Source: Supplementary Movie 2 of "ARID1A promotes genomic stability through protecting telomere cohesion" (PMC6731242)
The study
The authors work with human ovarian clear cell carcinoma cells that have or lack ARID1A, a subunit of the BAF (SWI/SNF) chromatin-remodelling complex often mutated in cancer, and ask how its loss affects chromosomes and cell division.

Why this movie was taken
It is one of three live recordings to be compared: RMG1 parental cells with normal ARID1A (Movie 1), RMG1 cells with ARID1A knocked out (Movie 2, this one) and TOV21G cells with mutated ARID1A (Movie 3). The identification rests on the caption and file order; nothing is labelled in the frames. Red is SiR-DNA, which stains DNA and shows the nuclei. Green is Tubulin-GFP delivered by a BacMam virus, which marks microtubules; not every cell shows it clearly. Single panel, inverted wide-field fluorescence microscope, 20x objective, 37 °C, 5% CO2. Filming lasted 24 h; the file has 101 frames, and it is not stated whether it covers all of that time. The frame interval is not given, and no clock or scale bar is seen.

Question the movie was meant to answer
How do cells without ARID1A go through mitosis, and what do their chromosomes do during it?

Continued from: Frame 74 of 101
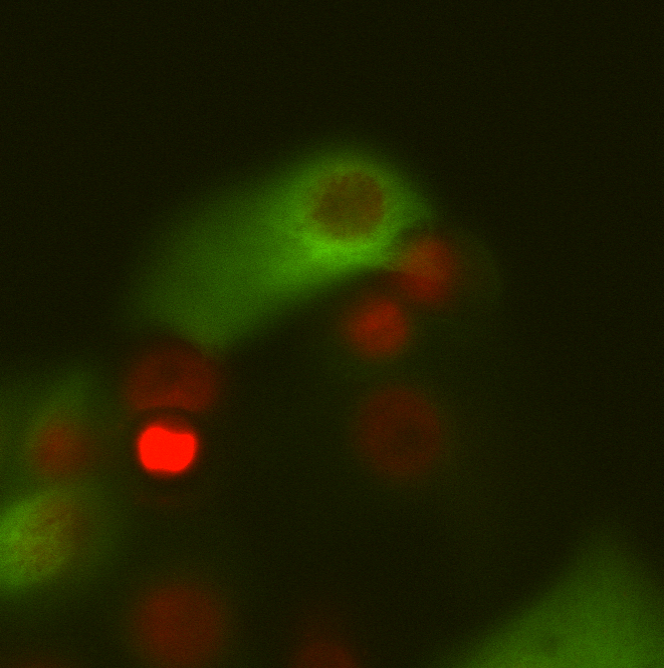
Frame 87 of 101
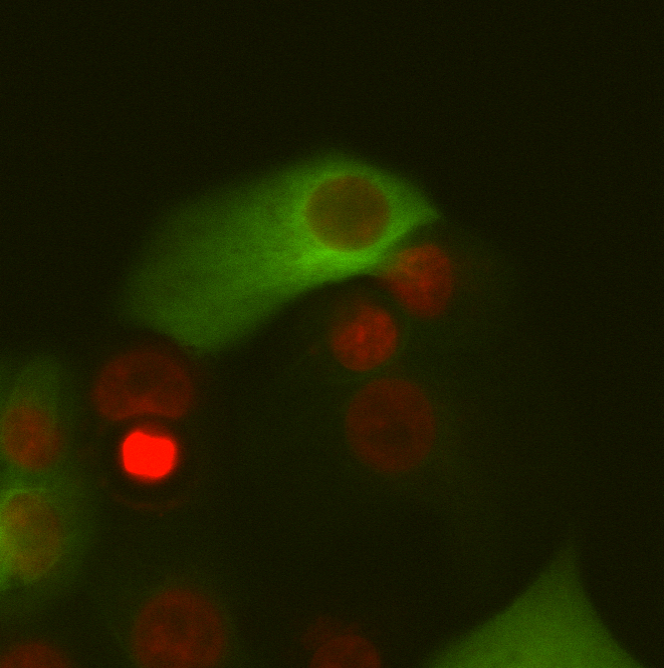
The daughters remain in interphase, and the inner nucleus has now rounded out. Its small upper peak, still present at frames 76–80, is gone in the focused views at 83 and 87, so that irregularity was probably transient rather than a lasting bridge scar. Bright SiR-DNA clumps persist inside it, probably heterochromatin. The outer nucleus still tapers toward the upper cell, while its tubulin fan becomes harder to see, so further spreading is unproven. A faint SiR-DNA speck beside the inner daughter at frame 87 resembles other weak cytoplasmic specks and is too dim to call a micronucleus.

The dense DNA remains condensed inside a dark round space, with the curved nucleus pressed to one side. A faint, broken line of dye now outlines the far side of that space, and a weak Tubulin-GFP rim surrounds it, as a thin shell of cytoplasm would. A crescent nucleus and a wide vacuole are the usual signs of a cell held inside another [PMC7563411], so the neighbour has possibly engulfed this cell, though two tightly packed cells are not excluded. At the lower edge, the large tubulin-positive cell narrows to a sharp, concave-sided tip, probably retracting its margin while one adhesion still holds. No other cell enters mitosis.

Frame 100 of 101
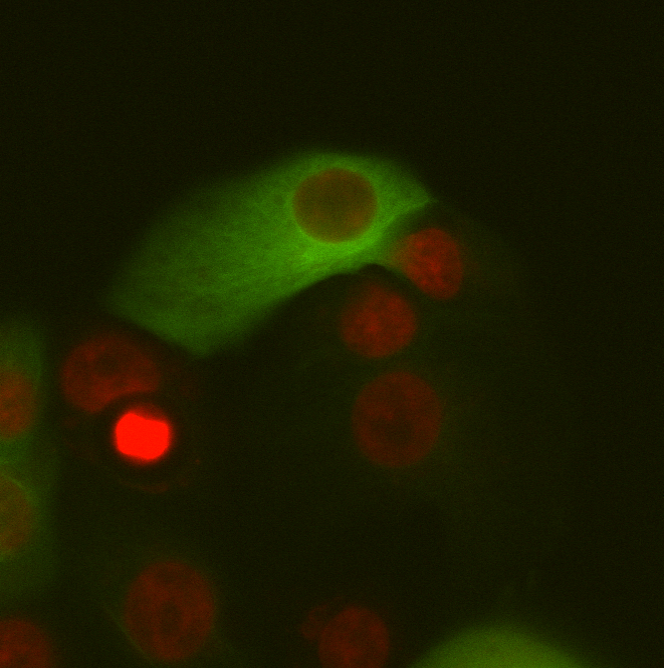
The daughters continue through interphase, and the inner nucleus grows: by frame 100 it is visibly wider and its SiR-DNA more even, probably through nuclear import and further decondensation, though focus affects texture. The outer nucleus still tapers toward the upper cell, whose edge it touches, so contact or crowding probably shapes it. The faint speck beside the inner daughter does not persist as a distinct body, so there is still no evidence that the bridged division left a micronucleus.

The curved nucleus swings back partway around the dense DNA, reversing its earlier course, its distance unchanged, its hollow side still facing it and the dark round space intact. A nucleus pushed aside by a vacuole holding a dead cell would behave this way, so engulfment gains support, but a tight neighbour remains possible.

The large tubulin-positive cell loses its sharp tip and ends in a smooth dome, supporting retraction after its last adhesion released. Near the lower edge, a dim patch of dye beside an interphase nucleus comes into better focus as small loops. It has accompanied that nucleus since early in the recording and is hollow and dimmer than chromatin, so dye in perinuclear organelles is more likely than micronuclei.

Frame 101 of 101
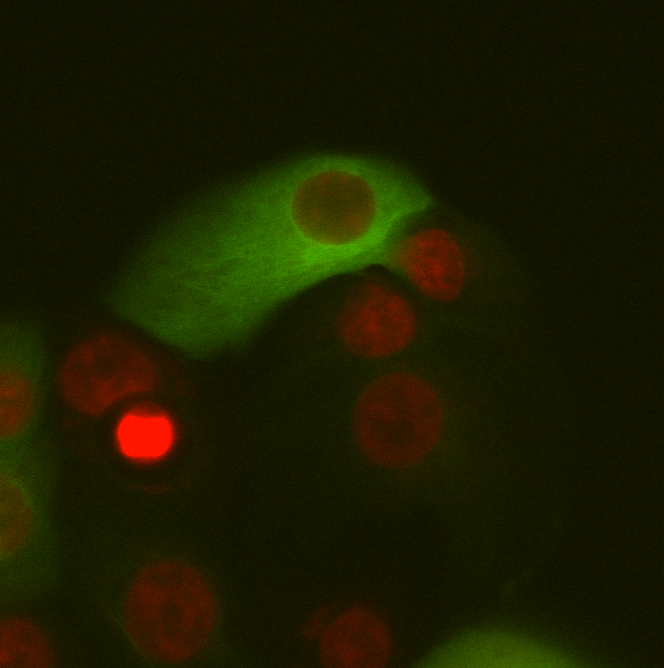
The cells remain in interphase over this last interval, and no new division begins. The two daughters keep separate nuclei with clumped SiR-DNA and no visible bridge or micronucleus. The dim loops of dye beside the nucleus near the lower edge persist, still better explained by perinuclear organelles than by micronuclei.

The dense DNA turns slightly within its dark round space, its notched side now looking flatter. The dimmer signal that fills the notch and rounds the outline was already there, and may be either glare from the saturated core or the rest of a rounded, dead nucleus. Long-lasting collapsed chromatin that turns freely favours a corpse over mitotic arrest, and the enclosing rim and crescent nucleus favour one held in a neighbour's vacuole, but engulfment is unproven.

The one division followed here showed late-aligning chromosomes and anaphase bridges, yet ended in two nuclei. Impaired sister untangling or cohesion without ARID1A could explain the bridges, but SiR-DNA under light can cause them too. Its length, in frames, lies between those of two ARID1A-normal cells if the intervals match, so no delay is shown, and attribution requires many cells and a second chromosome label.

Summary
One ovarian carcinoma cell, by the file order an RMG1 ARID1A knockout, divides while its neighbours stay in interphase. Its chromosomes condense into threads inside a rounding nucleus (frames 11–16). The envelope breaks down between frames 16 and 17, when tubulin enters the nuclear space and the chromosomes collapse into a ragged mass. A Tubulin-GFP spindle appears at frame 17, lengthens at 20 and is clearly two-poled by 22. Chromosomes align unevenly, with off-plate DNA at frames 23–27, and form a nearly straight plate by frame 30, which holds through 35. Sister sets part by frame 37, joined by DNA strands that persist at 40, narrow to a waist at 41 and show no continuous link from 42. A midbody-like tubulin link forms (42–47) and fades by 54. Two daughter nuclei re-form, at first lobed or wedge-shaped, then enlarge; the inner one rounds out and the outer one stays tapered. Breakdown to anaphase takes about 20 frames; the interval is unstated, so hours cannot be given. Another cell's dense DNA never divides and is probably pyknotic.

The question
The movie answers partly. A cell presumed to lack ARID1A builds a bipolar spindle, aligns its chromosomes with some stragglers, satisfies the checkpoint and forms two nuclei, but with anaphase bridges (frames 37–41, clearest at 40). A delay is not shown: in the ARID1A-normal recording two cells take about 12 and 24 frames from breakdown to anaphase, and an ARID1A-mutated TOV21G cell about 16, if the intervals match. One ARID1A-normal cell parts its sets without visible threads, while the other still has DNA in the gap at the file's last frame; the TOV21G cell has brief threads. Impaired topoisomerase IIα function without BAF, altered sister cohesion (the study's other movies manipulate the cohesin subunit STAG1) or fused chromosome ends could cause the bridges. SiR-DNA with imaging light also causes severe bridges in other human lines [PMC10509460]. These few cells cannot establish frequency or dependence on ARID1A.

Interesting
1. The bridges disappear without leaving a detectable micronucleus (frames 42–101). They may have been resolved or broken, leaving damage inside the nuclei. Disappearance is fairly certain; the mechanism is unknown. Faster, three-dimensional imaging with PICH, 53BP1 and envelope markers would distinguish these outcomes, and histone-GFP in place of SiR-DNA would test the dye.

2. The dense DNA sits in a dark round space beside a crescent nucleus, which swings around it one way (about frames 15–78) and then back (to 101) at a constant distance. Faint dye and tubulin rims enclose the space in later frames. The neighbour has perhaps engulfed a dead cell, or a live one that later died. Death is likely, engulfment plausible. Membrane, LAMP1 and caspase reporters would test both, and phospho-histone H3 would test mitotic arrest.

3. Chromosomes linger near both spindle poles before the plate forms (frames 23–25), then join it. Their presence is fairly sure; whether ARID1A loss makes this common is unknown. Kinetochore and checkpoint reporters such as Mad2 in matched ARID1A-normal and knockout cells, filmed at a stated interval, would tell.

